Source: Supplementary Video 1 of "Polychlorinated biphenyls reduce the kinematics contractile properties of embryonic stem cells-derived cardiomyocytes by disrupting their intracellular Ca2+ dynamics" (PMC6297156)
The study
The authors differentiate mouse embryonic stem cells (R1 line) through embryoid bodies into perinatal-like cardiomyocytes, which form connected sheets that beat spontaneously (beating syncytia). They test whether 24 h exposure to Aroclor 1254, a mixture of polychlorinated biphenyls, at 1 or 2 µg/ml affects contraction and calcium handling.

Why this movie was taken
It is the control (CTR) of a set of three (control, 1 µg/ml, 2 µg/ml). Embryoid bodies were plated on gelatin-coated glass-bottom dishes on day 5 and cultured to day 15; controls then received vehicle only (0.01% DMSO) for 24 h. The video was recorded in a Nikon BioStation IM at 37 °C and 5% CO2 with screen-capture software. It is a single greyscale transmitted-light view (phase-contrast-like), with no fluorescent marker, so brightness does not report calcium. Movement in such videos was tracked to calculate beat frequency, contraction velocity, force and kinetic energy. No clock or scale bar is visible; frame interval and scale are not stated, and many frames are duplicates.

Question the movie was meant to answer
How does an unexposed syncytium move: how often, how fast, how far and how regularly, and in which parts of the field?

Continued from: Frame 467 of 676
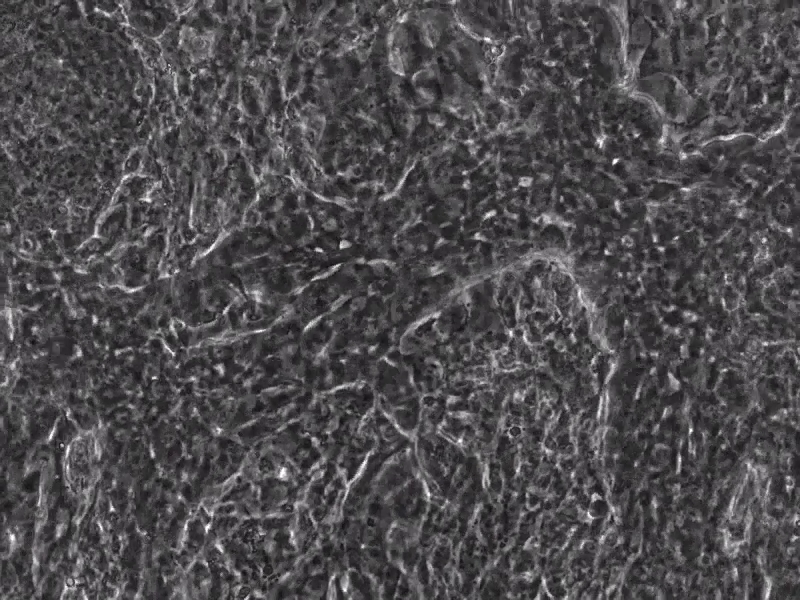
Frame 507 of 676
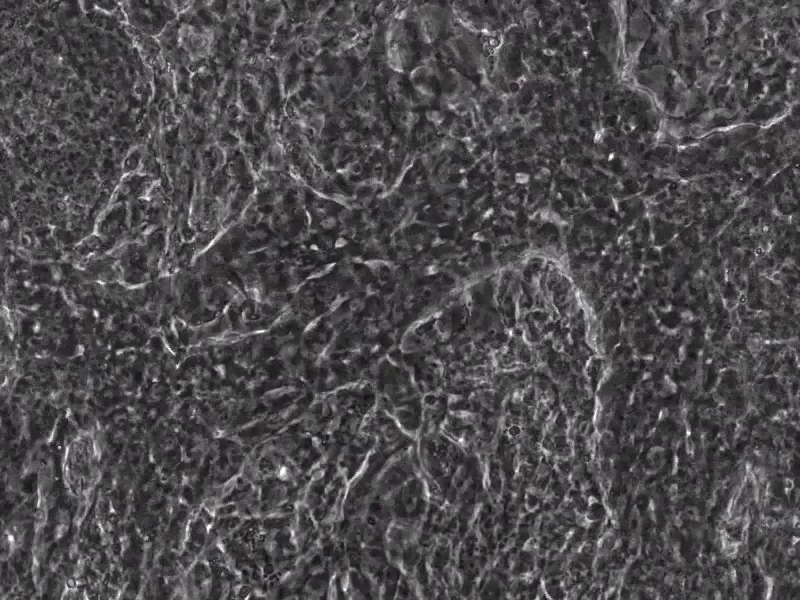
The syncytium beats strongly at frames 489, 497 and 505, eight frames apart, and small shifts at 475 and 481 mark probable beats caught at their edges. It is at rest again at 507. The pacemaker is therefore firing regularly, with no pause after 467.

In all three strong beats the upper-right border is drawn down, the arch's right limb moves outward and the strands between blur, with displacements that differ only slightly. The tissue right of the arch loses nearly a tenth of its area, the tissue above it a similar amount, and the tissue just inside the arch widens. The opposite sign inside the arch suggests that those cells are stretched by their neighbours, being weakly contractile or activated at another time.

Three near-equal beats in a row, sampled at almost the same moment, are good evidence that force hardly varies from beat to beat. The outlines return to the same places, arguing against residual tension or rising resting calcium.

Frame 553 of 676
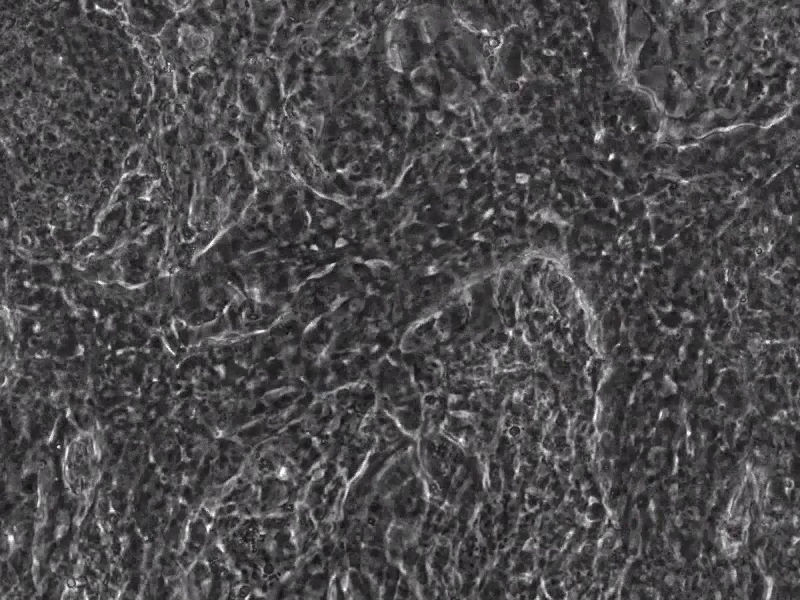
The syncytium beats at frames 511, 520, 528, 536, 543 and 551, roughly eight frames apart, and is in diastole at 553.

Two of these beats show the sequence. At 519 the left-edge cells have moved down while the far right is quiet; at 521 the right patch is short and shifted outward, with the border down, a small body near the right edge drawn toward the arch and the left recoiled. At 535 the border and the cells above the arch are pulled inward and down, with the left half displaced; at 537 only the outward shift on the right remains. The movement near 538 is therefore the end of a full twitch. The beat near 528 is seen only at its edges, on the left at 527 and on the right at 529, and 543 shows only a late remnant.

Contraction thus crosses the field from left to right in a frame or two and relaxes in the same order. Resting outlines again return, showing no residual tension.

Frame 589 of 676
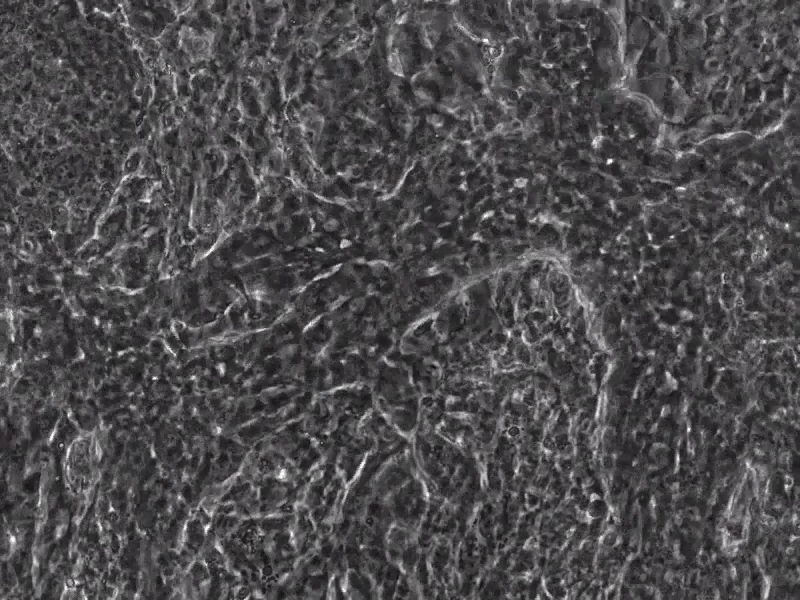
The syncytium beats at frames 559, 565, 575, 583 and 589, six to ten frames apart and about seven and a half on average. The pacemaker neither pauses nor slows stepwise; the scatter is within what uneven capture could produce.

At 559 the right patch is short and the border lies outward and down, a late but vigorous stage of a beat. At 565 the left-edge cells have moved down with the far right quiet, the early stage. At 575 and 583 only the late outward shift on the right is seen. At 589 the border is drawn well down, the arch's right limb moves outward and the oblique strands nearly vanish, while the left half moves by less than half as much.

Every view fits the same left-to-right twitch sampled at another moment, so the same coupled cells probably develop similar force in each, starting from an unloaded resting length.

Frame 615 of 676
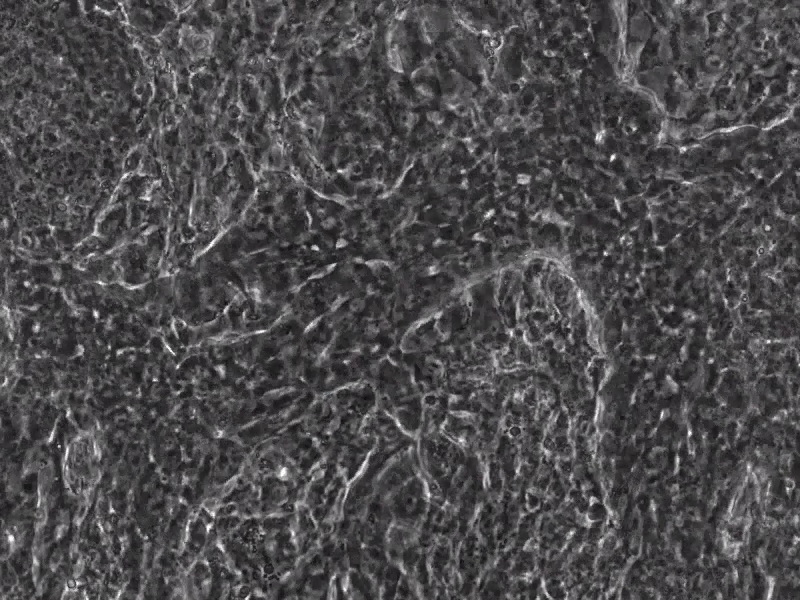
The syncytium beats near frames 597, 605 and 613, about eight frames apart, after relaxing from the frame 589 contraction. At 591 the right side is still shifted slightly outward while the left is at rest, the usual end of a twitch, and by 593 all is still.

At 605 the upper-right border is pulled down and inward and the left half is displaced, a moment before full shortening. At 613 the border is down, the arch's right limb is far outward and the strands blur. At 615 the right side has not quite finished relaxing: a small outward shift remains on the right, with the left already at rest. The beat near 597 is seen only as this late remnant.

Shortening has a similar reach each time, so calcium stores refill and excitability recovers within one short cycle. The even spacing supports a steady pacemaker over a grouping of beats.

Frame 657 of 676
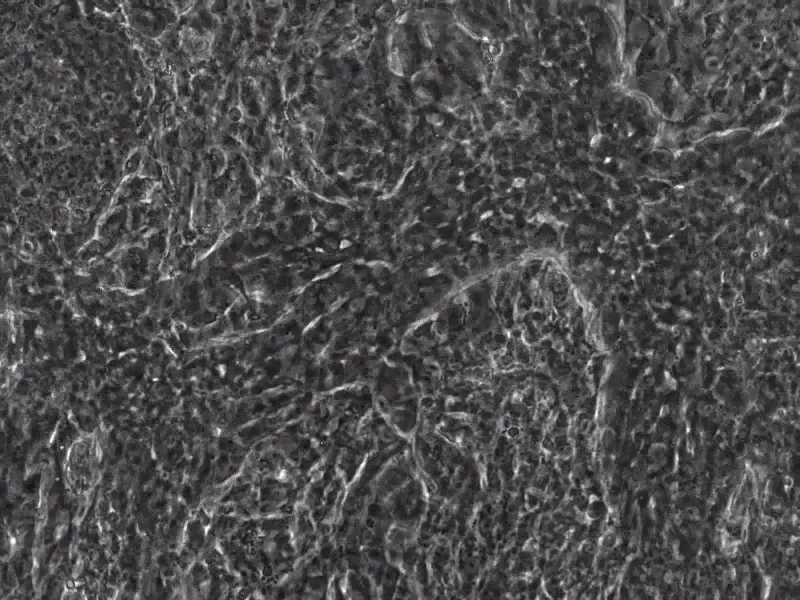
The syncytium continues to beat near frames 621, 629, 637, 643 and 657, with a faint shift on the right at 653 probably marking one more between the last two. The spacing remains seven to eight frames on average, with no sign of slowing.

At 629 and 637 the right side is displaced outward with the left nearly at rest, so both beats were caught late. At 643 only the left half has shifted slightly, the start of a twitch whose peak fell between views. At 657 the border and the cells above the arch are pulled down and inward, the arch's right limb begins to move outward and the left half is clearly displaced. Convergence is already strong above the arch and on the left but only partly developed right of the arch, so this view precedes full shortening there. Branched strands below the arch move away from the right patch, toward the lower left, which fits shortening on the left rather than a pull from the right.

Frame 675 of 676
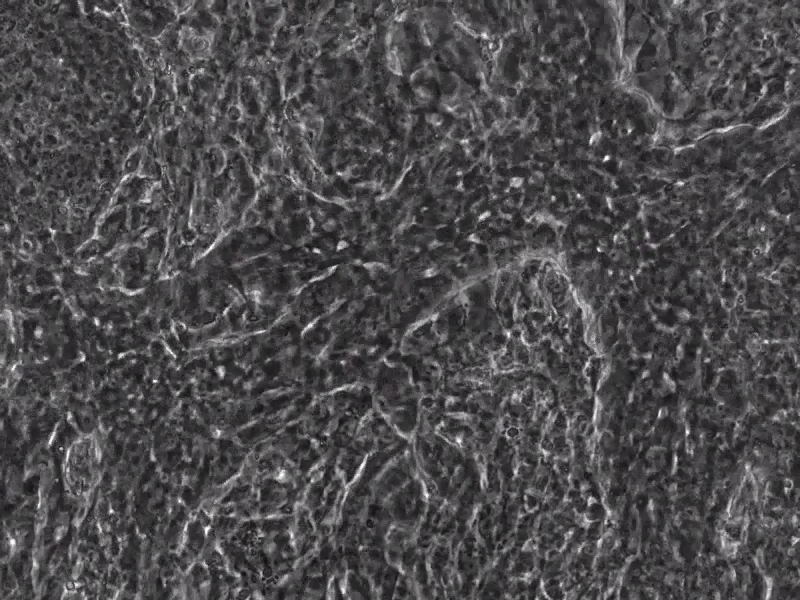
The syncytium relaxes from the frame 657 twitch by 661, beats near 667, rests through 673 and is shortening again at 675. At 659 and 667 only the late outward shift on the right is seen, with the left at rest.

At 675 the upper-right border and the cells above the arch are pulled inward and down, and the left half is displaced as much as the right, while the arch's right limb has hardly moved. The tissue above the arch and on the left has already converged by about a twentieth, and the tissue right of the arch has not. This is the same early stage as frames 19, 95 and 333, so the right patch is again the last to shorten.

Over the whole movie this control sheet beats about 90 times, roughly every seven and a half frames, with no clear pause or slowing. Each beat is a brief twitch that sweeps from the lower left to the right and recovers fully, probably driven by a regular pacemaker and well-coupled cells.

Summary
Cardiomyocytes in this stem-cell-derived sheet are known to fire spontaneously, pass action potentials through gap junctions and shorten when calcium is released. Calcium clearance and stretched neighbouring tissue then restore length. This movie shows only the mechanical result.

The sheet beats steadily from start to end. Beats follow one another about every seven and a half frames (for example 79, 87, 95, 103; 253, 261, 269; 489, 497, 505), with about 90 in all. Small movements such as 57, 141, 415 and 637 are the ends of full twitches, and 71, 169 and 643 are starts; a few beats, such as those near 126 and 156, fall almost entirely between views. Within a beat the lower-left cells move first, then the tissue above the arch is drawn inward and down, then the tissue right of the arch converges, and that right side relaxes last with a brief outward shift (297 to 299, 333 to 335, 519 to 521). Resting outlines stay in place throughout, so the tissue shows no residual tension or detachment.

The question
The movie answers most of it in relative terms. How often: one beat per 7.5 frames. How regularly: the average interval stays between 7.4 and 7.7 frames in every quarter of the movie, and the scatter of about one frame between single beats includes sampling error and uneven capture. How fast: rise and recoil together take about four frames, about half a cycle. How far: at the peak, displacement reaches about 1.7% of the field width on the right and less than half of that on the left, and the tissue above and right of the arch loses roughly a tenth of its local area. Physical rate, velocity and distance need the frame interval and scale, which are not given.

The companion recordings of cultures exposed to 1 and 2 µg/ml Aroclor beat about every 19 and 17 frames. If all three share a frame interval, the control beats more than twice as often, but that is not stated and there is only one field of each.

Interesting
First, contraction sweeps across the field from the lower left to the right and relaxes in the same order. A pacemaker at or beyond the lower-left edge would explain it. Regional delays between excitation and shortening could contribute: in human stem-cell-derived sheets, the order of contraction does not always match that of excitation (PMC7511828). Confidence is high for the mechanical order, low for the cause. Voltage or calcium mapping of the same field would separate the two.

Second, the beat is highly stereotyped. Views from many beats fall on one repeated cycle of movement, so apparent weak beats are full beats caught early or late. Confidence is high. Counting only views many frames apart would give a false picture of pauses and variable force.

Third, the tissue just inside the arch widens while its neighbours shorten. Its cells could be non-contractile, weakly coupled or stretched before their own shortening. Confidence is high for the stretch, low for the reason. Troponin, connexin-43 and vimentin staining with calcium imaging would discriminate.

